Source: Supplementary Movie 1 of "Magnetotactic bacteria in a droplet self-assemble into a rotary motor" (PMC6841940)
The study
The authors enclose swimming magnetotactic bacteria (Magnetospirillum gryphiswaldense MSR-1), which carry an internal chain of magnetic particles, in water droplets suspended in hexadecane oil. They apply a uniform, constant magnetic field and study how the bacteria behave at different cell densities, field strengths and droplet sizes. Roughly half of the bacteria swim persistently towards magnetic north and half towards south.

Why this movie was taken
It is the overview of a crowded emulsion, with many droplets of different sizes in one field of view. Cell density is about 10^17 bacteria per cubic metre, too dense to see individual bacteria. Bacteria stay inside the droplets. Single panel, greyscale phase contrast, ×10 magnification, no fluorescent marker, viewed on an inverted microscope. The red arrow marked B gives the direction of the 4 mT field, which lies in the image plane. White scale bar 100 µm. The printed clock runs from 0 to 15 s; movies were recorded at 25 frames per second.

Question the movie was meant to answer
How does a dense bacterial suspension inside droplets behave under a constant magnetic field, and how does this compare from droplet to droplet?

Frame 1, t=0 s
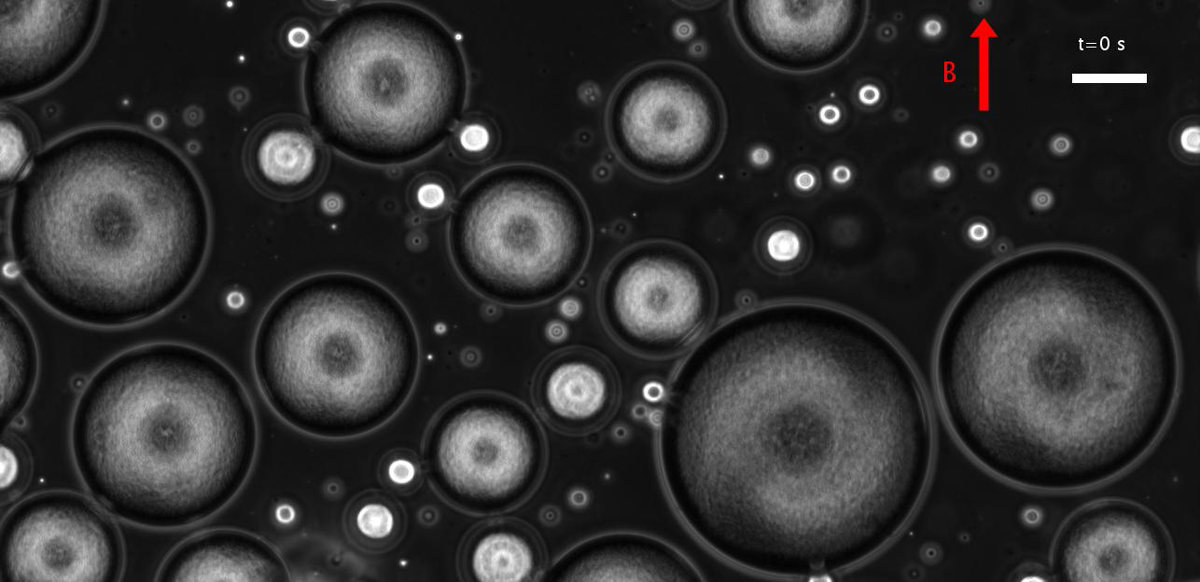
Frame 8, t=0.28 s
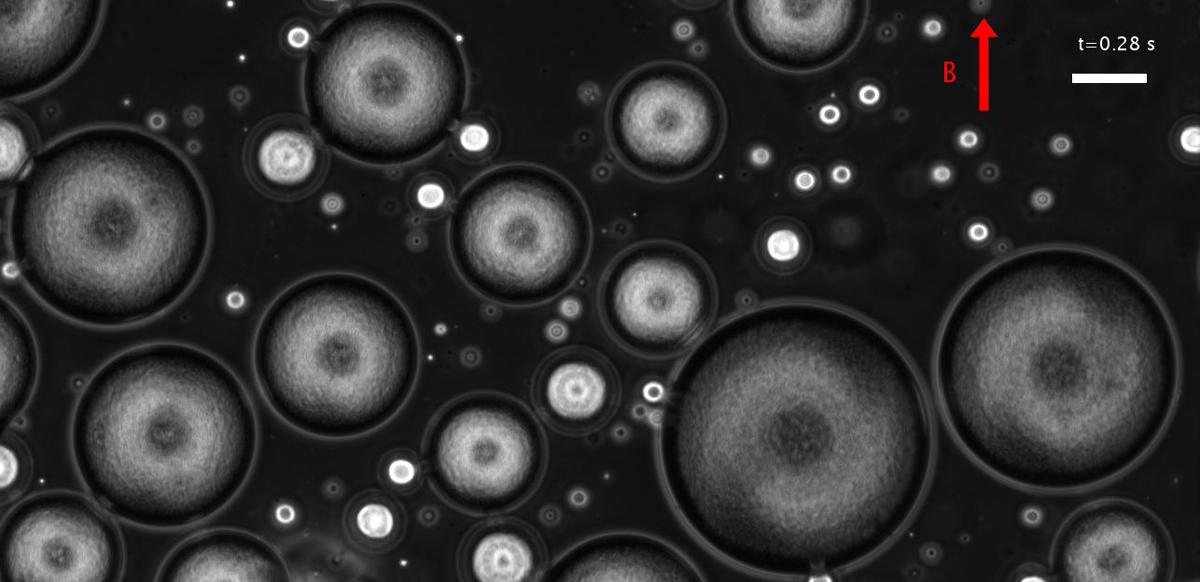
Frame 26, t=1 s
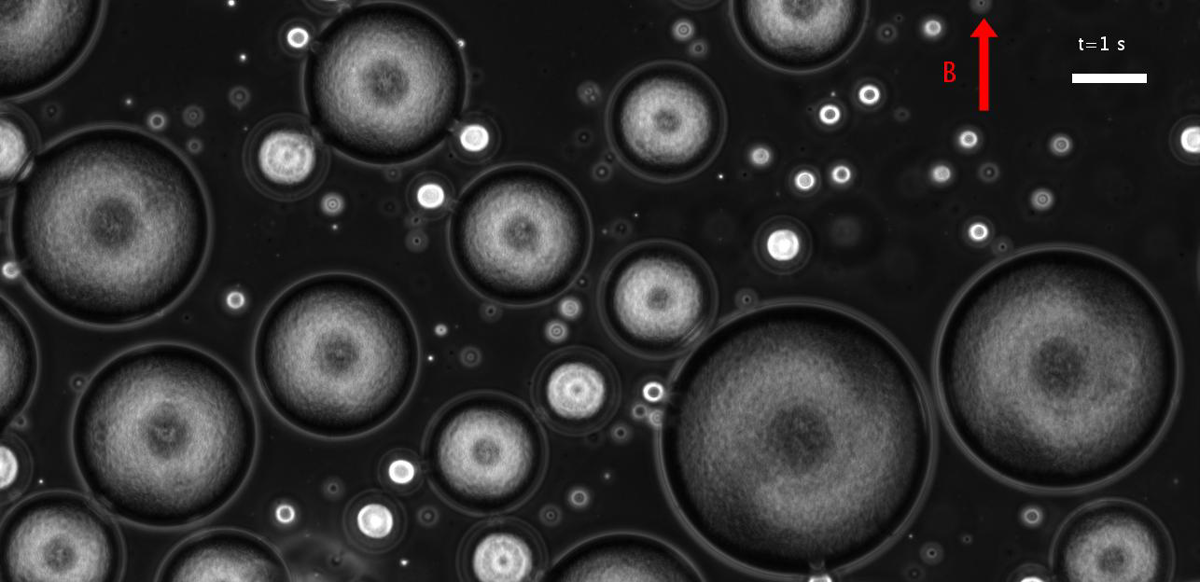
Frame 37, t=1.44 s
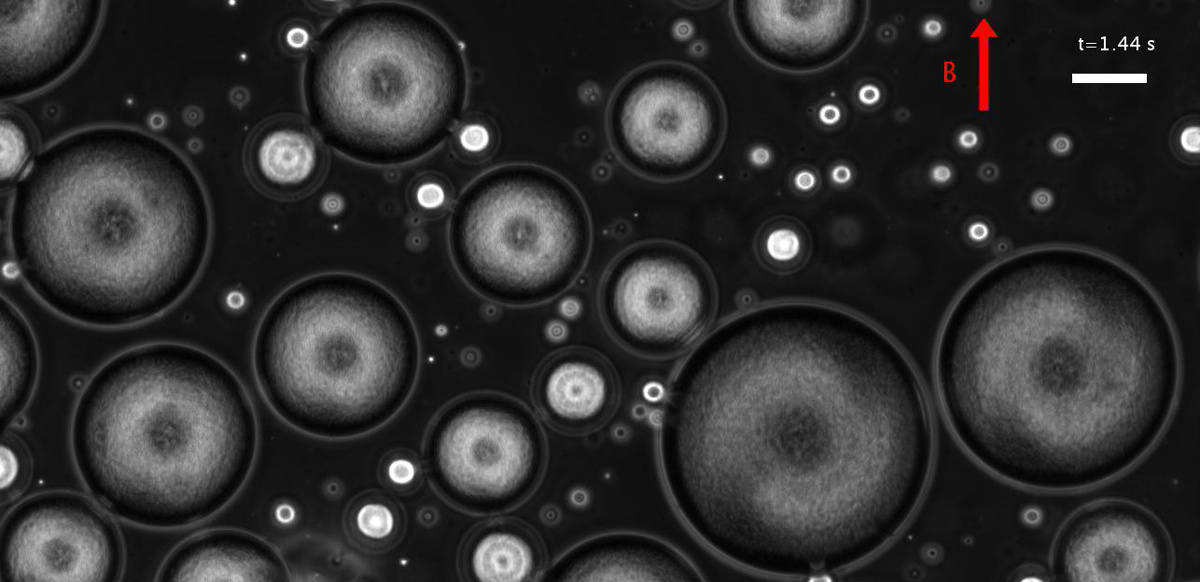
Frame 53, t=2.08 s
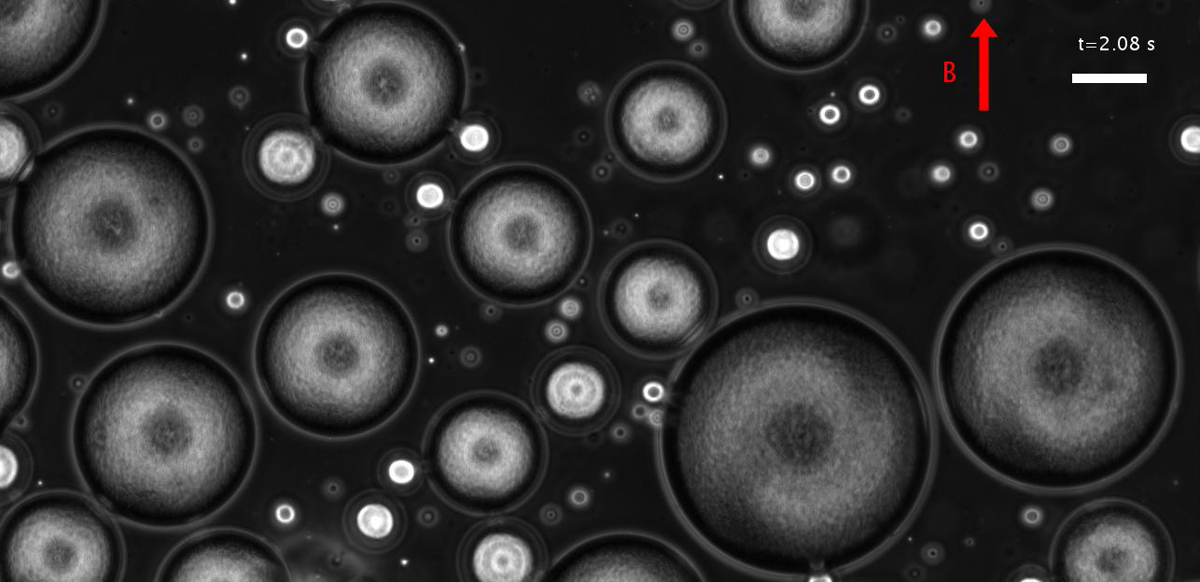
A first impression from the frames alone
Paired dark flanks with slow flow, a candidate for displaced crowds that act as the motor. The full-field frames show lasting dark indentations on a diagonal pair of flanks in the two largest droplets, and the notes find the flow nearly stalled there (about 6 and 2 µm/s) while grain is still renewed. The two-fold placement, shifted from both poles in the rotation sense, fits north- and south-seekers each carried past their pole and held against the sloping wall. That is inference, because dark shading is not a direct density signal and lighting bias exists. The anticlockwise droplet gives a sharp prediction: its pair should be mirrored.

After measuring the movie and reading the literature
Dark bands beside droplet poles, already described
In 10 of 10 fully visible clockwise-turning droplets of magnetic bacteria, two lasting dark bands lie just past the poles in the direction of rotation, and the authors already noted such bands and linked these regions to the crowds that drive the rotation.

Two things count against the finding as first written. The flow is not shown to be nearly stalled at both flanks: the south flank is slower than its mirror site in both halves of the movie in 9 of 10 fully visible droplets, but the north flank in only 1 of 10. A second estimator that follows only tangential motion finds no stall at all, just a three-fold or greater loss of correlation at both flanks of the two largest droplets, and lower correlation than the mirror sites in all five tested. Nor is the pattern special to the largest droplets.

What is seen is the shading. Averaged over 376 frames, all ten fully visible droplets, which all turn clockwise, carry a two-fold darkening of 17-23%. Its fitted axis lies clockwise of the field in 10 of 10, by 10-34 degrees, more in bigger droplets, and survives deliberate errors in the droplet centre. Each band runs from near the pole inward and downstream. Near the wall several north dips sit at the pole or slightly before it, and droplet H shows no displacement in the south at 0.5-0.7 R, so 'displaced' holds for the whole pattern and not at every radius.

The mirrored-pair prediction has one test case. The only anticlockwise droplet has the opposite north contrast in every quarter of the movie and at every tried centre, but it is half cropped and partly covered by debris. This is one supporting case, and with the field-reversal movie it makes lighting bias unlikely.

In Movie 7 the dark axis at +45 degrees fades within seconds of reversal and is followed by one near -47 degrees. The change is real; the new position may be a ghost of background subtraction. Field rotation was never filmed in what I opened.

The likeliest cause is accumulated north- and south-seekers swept from the poles into the vortex. That is inference: darkness is not calibrated density, and tilted cells scattering differently remain possible. That these zones drive the rotation is the authors' model, which I did not test.

The source paper already has this. It reports counter-flow regions shifted from the poles with the rotation, plots them and draws them as torque zones. In the review file the authors describe these dark regions, right of north and left of south, and then withdraw the remark as very weak evidence. Wall accumulation with plumes is known in capillaries. What remains is a modest measurement: the discarded shading is consistent across one field of droplets. The movie's scale bar also disagrees with Fig. 1a about two-fold, so speeds here are probably doubled.

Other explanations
1. Orientation-dependent scattering by tilted cells at uniform density (about 0.15). For: darkness is uncalibrated, and could be two-fold and mirrored. Against: reversal keeps the alignment axis, so shading should return almost at once, yet it faded over seconds (inference). 2. Lighting or optical bias (about 0.03). For: F and G carry strong one-sided shading. Against: axis clockwise in 10 of 10, opposite sign in K beside J, change on reversal. 3. Stuck aggregates (about 0.02). For: debris in K and some others. Against: pattern in every droplet, grain renewed.

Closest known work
PMC6841940 (source, passages, figures, peer review opened): same dark flanks, same displacement, same motor reading. Left as new: only the shading measured per droplet, its inward spiral, its size trend, and one mirrored example. PMC7419309 (opened): magnetotactic bacteria accumulate at a wall and form plumes with backflow; differs in capillary geometry, with no displaced pair and no rotary motor. PMC9365388 (abstract opening only): single cells in chambers, field against wall.

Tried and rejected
'Nearly stalled at both flanks' rejected: north slow in 1 of 10, and the tangential estimator disagrees. Movie 7 as proof of mirroring rejected because of a possible subtraction ghost; its flow at the flanks was too noisy. Movie 4 is fully mean-subtracted. Movie 5: droplet fit failed, shading not testable. Lag-2 velocities rejected as biased low. Printed-scale speeds not trusted. Claim that only the two largest droplets show it rejected.

